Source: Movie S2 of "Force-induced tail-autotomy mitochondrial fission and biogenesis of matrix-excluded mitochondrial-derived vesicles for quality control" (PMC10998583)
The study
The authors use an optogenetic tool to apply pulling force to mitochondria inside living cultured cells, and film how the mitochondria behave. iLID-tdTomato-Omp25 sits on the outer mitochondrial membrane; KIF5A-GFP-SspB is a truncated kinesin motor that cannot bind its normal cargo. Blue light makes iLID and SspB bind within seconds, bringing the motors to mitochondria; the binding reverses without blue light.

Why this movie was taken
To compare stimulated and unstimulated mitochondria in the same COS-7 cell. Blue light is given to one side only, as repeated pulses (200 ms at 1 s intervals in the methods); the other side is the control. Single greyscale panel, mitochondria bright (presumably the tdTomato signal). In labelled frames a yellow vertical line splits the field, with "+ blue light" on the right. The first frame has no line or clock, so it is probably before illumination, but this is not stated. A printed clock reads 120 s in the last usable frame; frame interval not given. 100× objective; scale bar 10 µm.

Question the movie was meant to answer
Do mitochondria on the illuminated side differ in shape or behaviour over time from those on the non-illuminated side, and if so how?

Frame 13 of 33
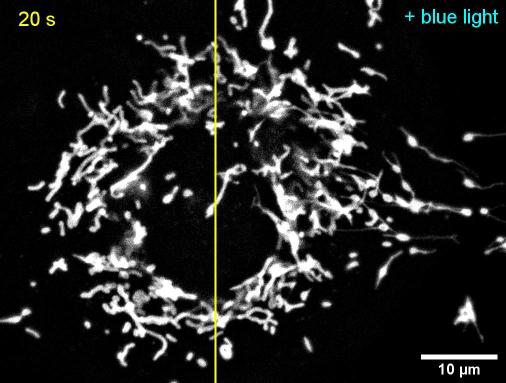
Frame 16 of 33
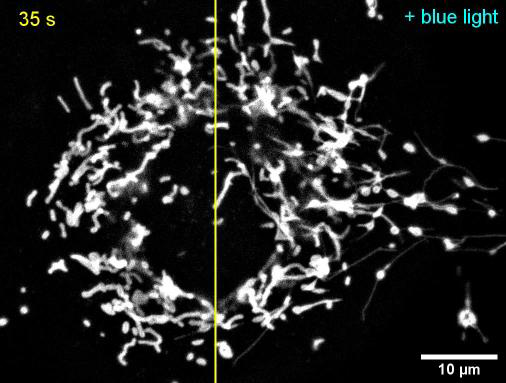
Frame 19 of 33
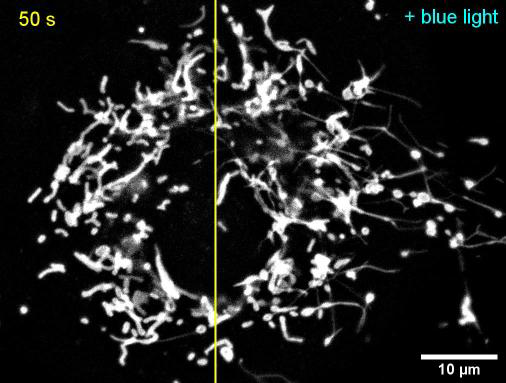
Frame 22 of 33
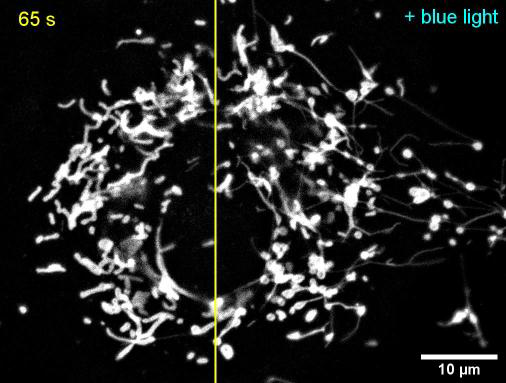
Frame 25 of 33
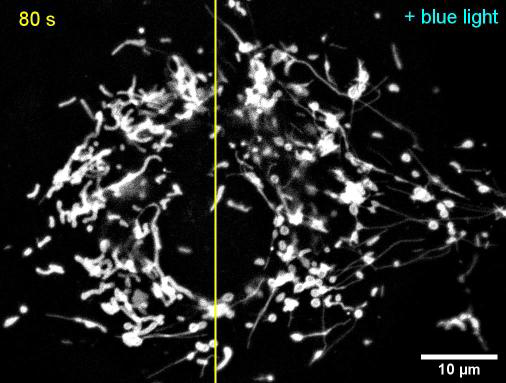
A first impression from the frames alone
Similar-looking threads differ in fate: one is shed within about 30 s of light, others stay stretched for tens of seconds. Seen: one bulb carries a long outward tail at 25 s and sits without it at 30-35 s, with the thread a clear gap away. A neighbour doubles its span to about 14 µm and keeps both threads, and a narrow link near the lower edge lasts from 45 to 80 s. Inference: thinning may not be sufficient for scission, so a second, stochastic or locally recruited step (Drp1, ER or actin contact, local lipid) could set the timing. Rupture at different local tension is the alternative.

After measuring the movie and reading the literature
Pulled mitochondrial threads snap at different times
Among four threads pulled from three mitochondria in one cell, one snapped within about 30 seconds of light and the others lasted longer, a spread of fates that the source paper already shows and links to the cell's fission machinery.

The decisive tests cannot be run on this film: it has no DRP1 or ER channel and no DRP1-deficient cell. What follows concerns four free threads on three mitochondria, and one bridge, in one cell.

Blue light recruits kinesin to mitochondria on the right, and within 10-25 s bodies round up and thin threads are drawn out. One loss is a proven separation. A three-armed mitochondrion becomes a bulb with an 8-9 µm tail at 20-25 s; at 30 and 35 s the bulb is bare, a dark gap of 1.5-1.8 µm follows, and the freed thread is still visible.

The contrast with the neighbour is weaker than claimed. It more than doubles in span, to at least 12 µm, but keeps both threads only to 40 s. One is gone at 45 s, aged 15-25 s against 10-15 s for the first. Only the other persists to about 80 s, through a crowded stretch. The lower-edge link lasts from 45 to about 80 s, but it is three to four times brighter than the thin threads and seems to bridge to that same neighbour, so it is neither similar-looking nor independent. An isolated third mitochondrion gives a cleaner comparison: its tail dims but stays for 30-35 s, then disappears by 50 s, though retraction is possible.

The idea that thinness alone does not set the timing is therefore plausible. The third tail stayed attached while dimmer than the first tail's median. Against this, the first tail had a local thin spot before it broke. Cause and randomness are not shown here.

The paper supplies the mechanism. Losing DRP1 or MFF leaves thread formation but lowers light-driven fission from 46 to 5-13 x10^-3 /min/µm2, and 28 of 34 cuts lie at ER crossings against 13 expected. These are rates and sites, not waiting times, and some fission remains, so tension or rupture may contribute.

The observation is not new. Figure 2F shows this bulb losing its tail between 29 and 31 s. Other panels show cuts from 16 to 158 s after light and a retrieved tubule, and the authors suggest sustained force gives time for recruitment. Compressed mitochondria were already proposed to divide after stochastic DRP1 recruitment, and pulled tubes to break stochastically. What I did not find is a per-thread lifetime curve with and without DRP1.

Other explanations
(a) Tension rupture or friction-limited lysis set by local tension and extension rate: about 25% as the main cause, likely a contributor. For: pulled membrane tubes break stochastically, sooner when pulled faster (PMC5576516); residual fission without DRP1; T1's local flux minimum of 58. Against: strong DRP1/MFF dependence. Tension was not measured.
(b) Different structures rather than different fates: true for the link (3-4 times brighter than thin threads, spans two bodies), not for T1 against T3.
(c) Retraction rather than scission: not excluded for the T2 upper thread or T3 at 5 s intervals; excluded for T1.
(d) Focus loss or bleaching of T1's tail: excluded, as bulb and freed thread are both visible with a gap.
(e) Tracking error in the crowded lower edge at 45-60 s: possible for T2 lower thread and link.

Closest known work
PMC10998583 (source; opened): same cell and event, same second-step idea with DRP1/MFF loss. Left as new: nothing in the observation; only a per-thread lifetime curve is missing.
PMC5679753 (eLife 2017; passages opened), the nearest other paper: squeezed mitochondria thin but do not divide without DRP1 (0 of 50 in the DRP1-CRISPR bacterial assay; 10 of 41 in the AFM assay), and variable delay 'may reflect stochastic differences in DRP1 recruitment and activation kinetics'. Same inference, different force (compression).
PMC5576516 (Cell 2017; passages opened): pulled endophilin-coated tubes break stochastically, sooner at higher speed; single-membrane tubes.
PMC11617631 (Biophys J 2024; passages opened): tension-driven fission of double-membrane tubes, no cells.
PMC6286342 (abstract only); PMC7478960 (abstract only).

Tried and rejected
Bleaching or focus for T1's loss: rejected. 'Similar-looking' for the link: rejected. 14 µm span: not verifiable. Straight-line gap test alone: misleading on curved tails. First trace script failed, rerun. A lifetime census in S3/S4 was not attempted: 10 s sampling and crossings make identities unreliable. T3 was added as one extra isolated case, chosen by eye, so not a random sample.

